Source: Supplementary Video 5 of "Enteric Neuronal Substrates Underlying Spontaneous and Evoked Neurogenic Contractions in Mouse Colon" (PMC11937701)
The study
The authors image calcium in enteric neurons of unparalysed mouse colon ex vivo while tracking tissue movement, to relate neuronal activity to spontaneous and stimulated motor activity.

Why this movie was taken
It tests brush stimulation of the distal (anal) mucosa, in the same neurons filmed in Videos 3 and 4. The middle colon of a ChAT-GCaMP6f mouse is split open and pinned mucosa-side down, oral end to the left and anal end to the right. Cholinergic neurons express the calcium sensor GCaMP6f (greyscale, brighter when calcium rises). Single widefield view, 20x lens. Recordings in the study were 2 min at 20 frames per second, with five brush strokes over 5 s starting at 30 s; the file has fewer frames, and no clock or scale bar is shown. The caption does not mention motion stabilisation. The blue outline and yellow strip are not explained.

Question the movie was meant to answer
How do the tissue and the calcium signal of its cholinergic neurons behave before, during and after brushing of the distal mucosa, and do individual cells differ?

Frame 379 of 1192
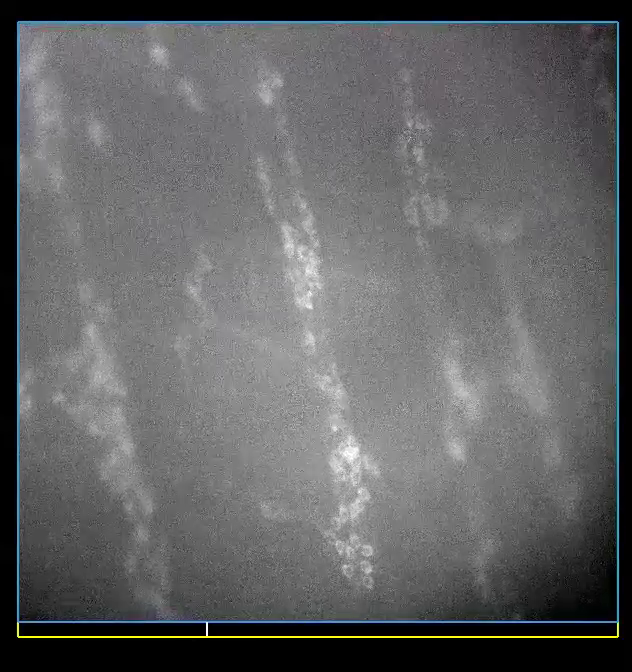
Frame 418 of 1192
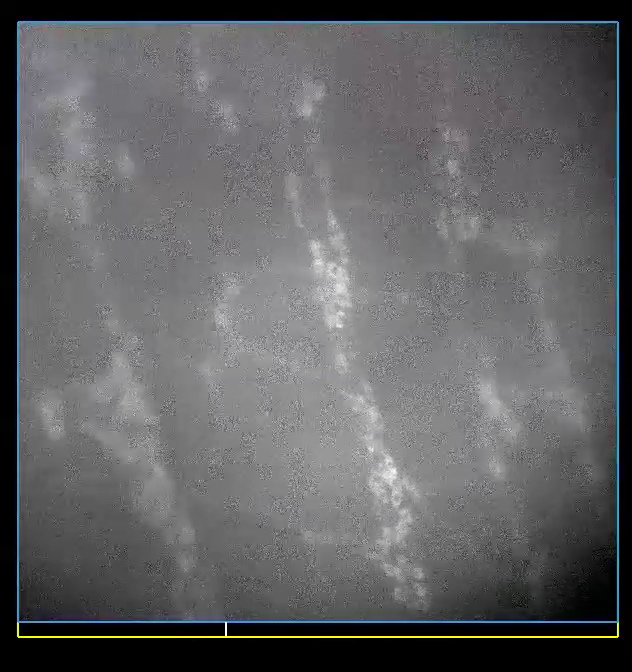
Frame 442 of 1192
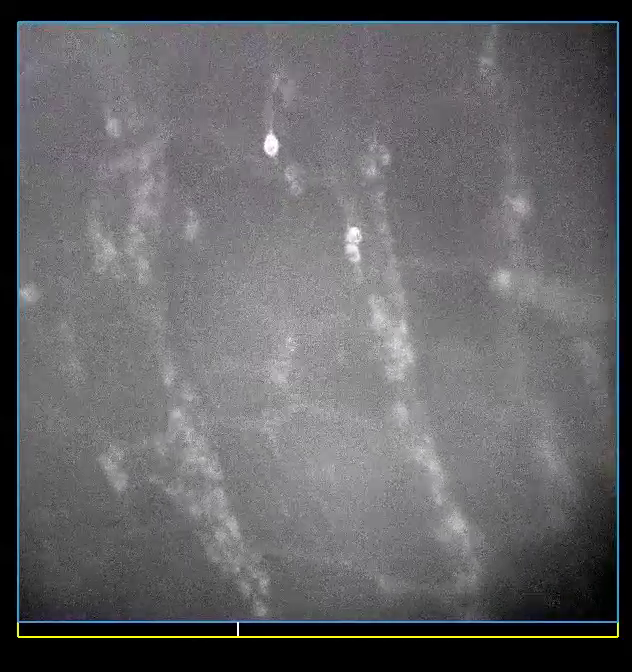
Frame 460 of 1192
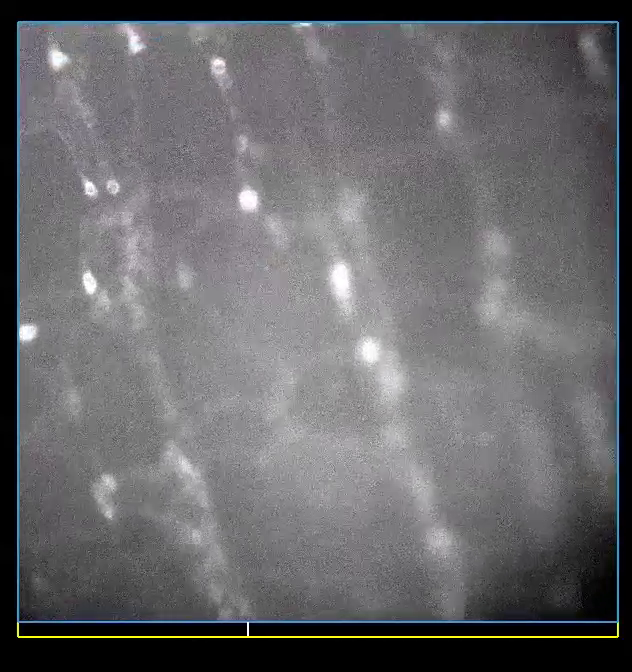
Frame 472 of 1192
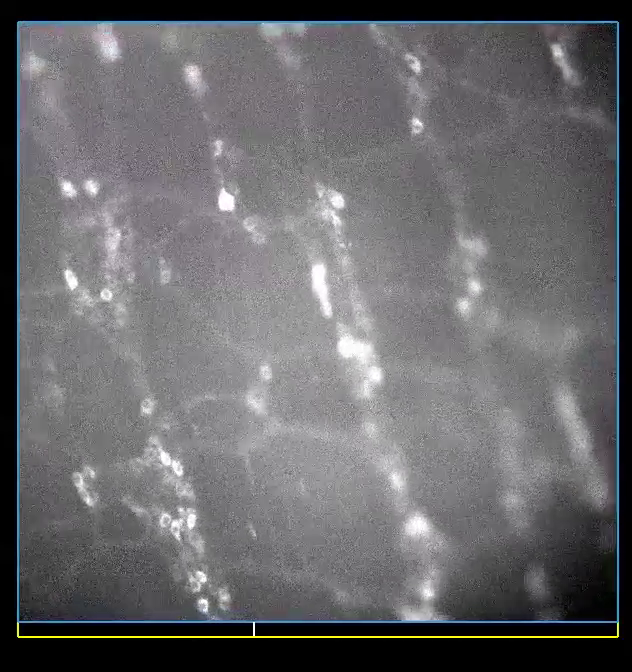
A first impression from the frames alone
The tissue slides anally before any visible cell-body firing, and firing precedes local circular shortening. The frames show a large anal slide from about frame 403, first firing about frame 423 and local shortening about frame 437. The first movement therefore has no visible local cholinergic trigger, while circular shortening does have an antecedent. Longitudinal muscle outside or above the field may pull first and stretch these ganglia. The first neurons could then be mechanosensory cells linking longitudinal pull to circular contraction, or members of a circuit already active elsewhere (inference). Myenteric neurons sensitive to deformation are established in other work.

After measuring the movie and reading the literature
Gut slides first, then neurons, then squeeze
After one brushing of the anal mucosa, this piece of mouse colon slides toward the anus about two seconds before the first filmed cholinergic neurons light up strongly and about three seconds before it shortens around its circumference, an order of events the authors already report; whether the slide causes the firing was not tested.

The tests that would decide cause, paralysis and passive deformation of the same ganglia, cannot be run on these files. What follows is an order of events in one anal-brush contraction, not a mechanism.

The whole field slides anally from frame 405, in 11 of 11 tracked landmarks. Two of 11 regions, an oral-side neuron and the side branch of the central ganglion, then fire strongly at 423-425; none does so between 405 and 421. Circumferential shortening starts at 435-437. At about ten frames per second (inferred), firing lags the slide by two seconds and leads shortening by about one.

One statement fails. The first-firing neuron was not silent before the slide: it brightened by 22-31% from about frame 361. I do not read this as a signal for the slide. The same test slid over the earlier record finds comparable rises in other cells at other times.

The other movies divide. In Video 2, an anal slide precedes all 4 onsets found in 7 regions. In Video 3, movement precedes 5 of 6 onsets, but it is not a uniform anal slide. In Video 4, oral brushing makes 6 of 8 regions fire, including both early sites here, with at most 5.4 px of displacement and before movement passes 10 px. The authors report that this brush response is blocked by hexamethonium, hence synaptic. So these cells can be driven by the circuit without a slide; whether they were in the present movie is untested. In Video 1, seen by eye, longitudinal fibres light before circular fibres and neurons.

Mechanical drive is not excluded. Whole-field longitudinal strain is at most 1.2%, yet distances near the first cell change by about a tenth, in both directions. Against it, the fastest sliding passes without firing, while known mechanosensitive cells of mouse colon fire mainly during dynamic deformation.

The source paper already gives this sequence. Longitudinal calcium goes with the first, usually rightward movement; early cholinergic cells start just after it; circular muscle follows. For distal brushing, Figure 10B places early cells about one second after movement onset. The authors suggest that early cells may be motor neurons to longitudinal muscle.

I conclude that a motor programme recruiting longitudinal before circular muscle, with slide and firing as two outputs, is the likeliest account (about 65%). The finding is right in outline, already published, and overstated in saying that no visible activity precedes the slide.

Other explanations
1. Mechanosensory relay (slide deforms the first cells, which drive circular muscle). For: strong firing follows the slide in 2 of 2 responding regions here before shortening, 4 of 4 in mmc2 and 5 of 6 in mmc3; deformation of about 10% near the first cell; mechanosensitive neurons exist in mouse colon. Against: 6 of 8 regions in mmc4 fire without a slide; the fastest sliding (409-421) passes with 0 of 11 regions firing, whereas known mouse colon cells fire mainly during dynamic deformation; 9 of 11 regions are carried along without reaching 5 SD. Not excluded. Likelihood about 0.2.

2. Passive slide by muscle outside the field, local firing independent of it. For: mostly common translation, affine longitudinal strain at most 1.2%. Remote and local longitudinal muscle cannot be told apart here; mmc1 shows local longitudinal fibres active in another preparation. Likelihood about 0.1.

3. Artefact: blur at 415-419 dims the first cell (37 at 417) and could hide firing a few frames earlier; indicator lag is tenths of a second (general knowledge). Neither removes a gap of about 2 s. Likelihood about 0.05.

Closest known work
PMC11937701 (source, opened): nearest. Same stimulus, order and cell class, over many cells and animals. Left as new here: only a rough local strain estimate and the note that the first-firing cell was not silent before the slide, in one cell.
PMC4639702 (opened, passages): GCaMP3 with motion tracking in mouse colon; myenteric activity about 10 s after contraction onset in a spontaneous complex, synchronised firing after anal elongation. Differs: no early-subtype timing against an initial slide.
PMC3388088 (opened, passages): 15% of myenteric neurons per ganglion in mouse colon are rapidly adapting mechanosensitive, and respond after synaptic block. Differs: imposed deformation, no motor complex.
PMC3997013 (abstract only): neuromechanical loop in rabbit distal colon; stimulus is distension.
PMC4602087 (abstract only): enteric neurons respond mainly to compression or stretch rather than shear.

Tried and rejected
I first treated the pre-slide rise of the first-firing cell as evidence against a slide-first account; the sliding-window test found comparable rises at other times, so it is now used only to say the cell was not silent. I first said mmc3 does not repeat the finding; counted onsets show movement first in 5 of 6 responding regions, only the direction differs. Simple whole-field longitudinal stretch was looked for and not found, but local deformation of about 10% was. A field-wide focus change as cause of the early rise was rejected (median change 0% in 109 peaks); a local focus effect was not. Stabilised SD over the lower ganglion is edge and focus noise. Failed runs: phase correlation argument error and an empty run, both replaced.

